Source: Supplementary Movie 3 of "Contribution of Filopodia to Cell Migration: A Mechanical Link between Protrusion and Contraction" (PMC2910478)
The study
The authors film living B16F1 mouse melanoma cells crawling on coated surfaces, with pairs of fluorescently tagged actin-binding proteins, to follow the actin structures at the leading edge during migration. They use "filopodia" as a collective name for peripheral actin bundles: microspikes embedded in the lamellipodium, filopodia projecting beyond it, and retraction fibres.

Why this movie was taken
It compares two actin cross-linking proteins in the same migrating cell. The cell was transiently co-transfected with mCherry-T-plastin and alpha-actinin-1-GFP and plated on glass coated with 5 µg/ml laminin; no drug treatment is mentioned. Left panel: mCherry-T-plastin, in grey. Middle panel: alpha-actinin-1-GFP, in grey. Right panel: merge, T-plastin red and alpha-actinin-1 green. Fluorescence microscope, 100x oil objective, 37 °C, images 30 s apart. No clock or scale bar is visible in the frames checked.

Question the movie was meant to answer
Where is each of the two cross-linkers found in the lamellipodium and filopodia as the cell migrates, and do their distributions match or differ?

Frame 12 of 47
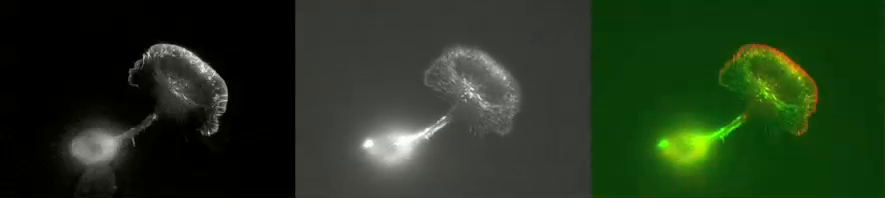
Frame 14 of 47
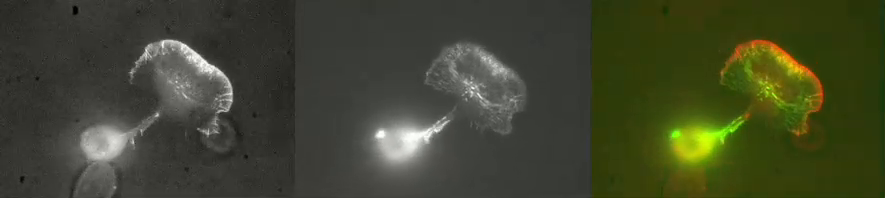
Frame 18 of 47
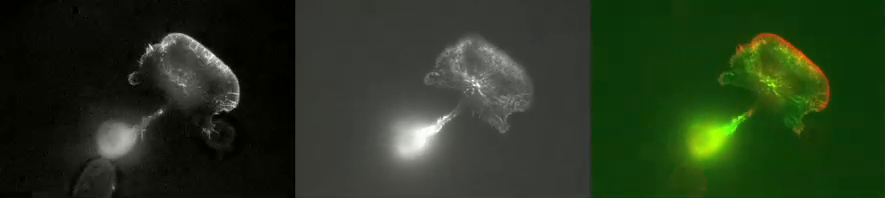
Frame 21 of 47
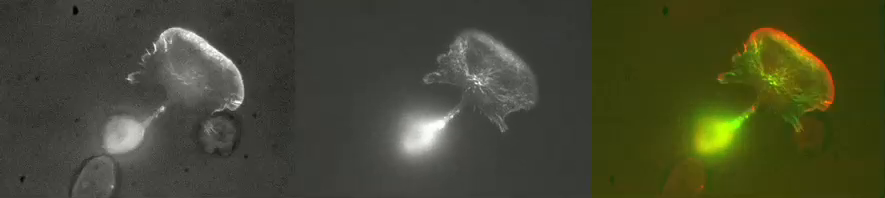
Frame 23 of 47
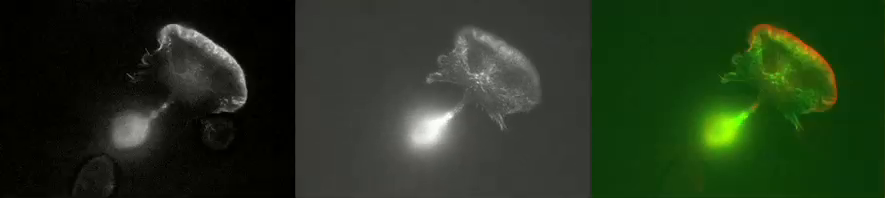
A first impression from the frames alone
One stalled protrusion appears to change cross-linker, from T-plastin to alpha-actinin-1. Seen: as the lower lobe stalls, its T-plastin edge contracts into a small star of spikes. The star loses its strand to the active rim and fades to a trace, while alpha-actinin-1 brightens into a finger-like bundle at the same place. T-plastin is also visible there in dark-background frames (18, 19) and nearly gone in another dark one (23), so display scaling alone does not explain the loss. Established: cross-linkers with different sizes and binding lifetimes can sort onto differently spaced actin. Inference: the bundle may remain while tight plastin packing gives way to wider alpha-actinin packing as assembly stops and tension rises. That would make cross-linker composition a local clock for protrusion becoming a retraction fibre. Alternatively, the T-plastin spikes disassemble and a separate alpha-actinin bundle is uncovered.

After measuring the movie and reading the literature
Shrinking cell lobe loses its edge protein first
As one side lobe of a crawling melanoma cell collapses, T-plastin at its edge fades faster than alpha-actinin, which is mostly gathered from the lobe into a thin finger, so this single event does not show one cross-linker replacing the other.

This is one lobe in one cell, and the deciding test cannot be run, because actin is not labelled. The reader saw something real, but the pixels do not show a swap.

The lower lobe stops advancing. Its T-plastin edge collapses into a star of spikes that fades after its strand to the active rim is lost at frames 20-21. The T-plastin panel is rescaled frame by frame, so I compared frames with similar backgrounds: the T-plastin peak fell from 94 to 52 (frames 14, 21) and 119 to 26 (frames 15, 22), with the active rim nearly constant. Debris did not move. The loss is real.

The alpha-actinin finger does brighten at its peak, yet the lobe's total alpha-actinin fell from 11,497 to 5,009 between frames 14 and 22 as its area shrank from 498 to 175 pixels. The fall held for all nine combinations of threshold and boundary tried, and the same kind of sum does detect a visible gain elsewhere. Alpha-actinin was present before the stall, and its front retreats. In spike pixels poor in alpha-actinin, T-plastin disappeared while alpha-actinin stayed flat; in shared pixels both declined. The simplest account is a lost T-plastin edge and an inner alpha-actinin mesh squeezed into a narrow finger. What makes T-plastin leave is untested.

Some measurements go the other way. In the shared pixels T-plastin fell faster than alpha-actinin, and alpha-actinin rose there between frames 15 and 18, along with T-plastin. The two signals overlap at fine scale. A falling lobe total does not exclude recruitment to one strand. 

A second lobe of the same cell keeps a fading T-plastin spike outside its alpha-actinin blob for several minutes, though not in every frame free of alpha-actinin. None of five other movies opened has alpha-actinin. In three T-plastin movies some old or retracting structures keep T-plastin, but others fade, and its ratio to actin in one rear branch dipped before recovering.

The source paper reports the zoning, T-plastin distal and alpha-actinin proximal, but not this lobe over time. Later work finds T-plastin in active, myosin-free protrusions and suggests that alpha-actinin bundles exclude it; yeast fimbrin and alpha-actinin compete for actin. What remains new is one time course of a known pattern. Exchange on a surviving bundle stays possible, at about 12%. Filming stalling lobes with an actin label and both cross-linkers at 1-2 s intervals would decide.

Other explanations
1. True exchange on one persistent bundle (about 12%). For: overlap in the core, T-plastin falling faster than alpha-actinin there. Against: alpha-actinin does not rise there after frame 18 (34.6 at 18, 22.2 at 22), its lobe total falls, and it never enters the alpha-actinin-poor spikes. Missing test: actin label.
2. Separate alpha-actinin bundle with genuine local recruitment, uncovered as the spikes go (about 13%). For: peak top-hat roughly doubles while rim alpha-actinin falls; the finger lines up with an inner strand visible by frames 16-19. Against: no net gain in the lobe. A falling lobe total does not exclude recruitment to one strand.
3. Artefact (about 5%): per-frame rescaling and variable additive background in the T-plastin panel, haze from the round object under the star, or local focus change. Against: matched frames, stable debris, sharp rim. Local focus was not measured.

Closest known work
Nearest: PMC2910478 (source, opened). Same proteins and cell; it reports the distal T-plastin/proximal alpha-actinin zoning. New here is only the time course of one collapsing lobe.
PMC7511357 (opened, passages): T-plastin enriched in active protrusions free of myosin II activity, absent from stress fibres; suggests exclusion by alpha-actinin or wide spacing, citing Winkelman 2016 (not opened). Same: T-plastin marks active protrusion. Different: endothelial cells; no single lobe followed with both cross-linkers in the passages read.
PMC6557641 (opened, passages): fission yeast fimbrin and alpha-actinin compete for actin, fimbrin alone outcompeting alpha-actinin through longer residence; alpha-actinin with tropomyosin competes successfully. Same families, different organism and structures.
PMC8478941 (abstract opening only): alpha-actinin and fascin sort into domains in vitro; other short cross-linker.
PMC4167701 (abstract opening only): filopodia shaft adhesions mature with local lamellipodium advance and retraction; no cross-linker exchange in the abstract.

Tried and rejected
Display scaling as cause of T-plastin loss: rejected with matched frames. Drift: rejected. Panel misregistration: horizontal offset 0.1-1.5 px, vertical up to 1.0 px in late frames; too small to make the zones, but a rough check since the two proteins differ in structure. Positive control for a summed alpha-actinin gain: the same kind of background-subtracted sum on the fan detects the visible late brightening, 115,776 (frame 28) to 182,863 (34). Discarded: box values after frame 24 in checks, where rim and cell-body glow enter. Weakened: a claim of constant T-plastin/actin in f2; the ratio varies 0.59-1.52 and the two fluorophores may bleach differently. f7 and f9 were judged by eye only.

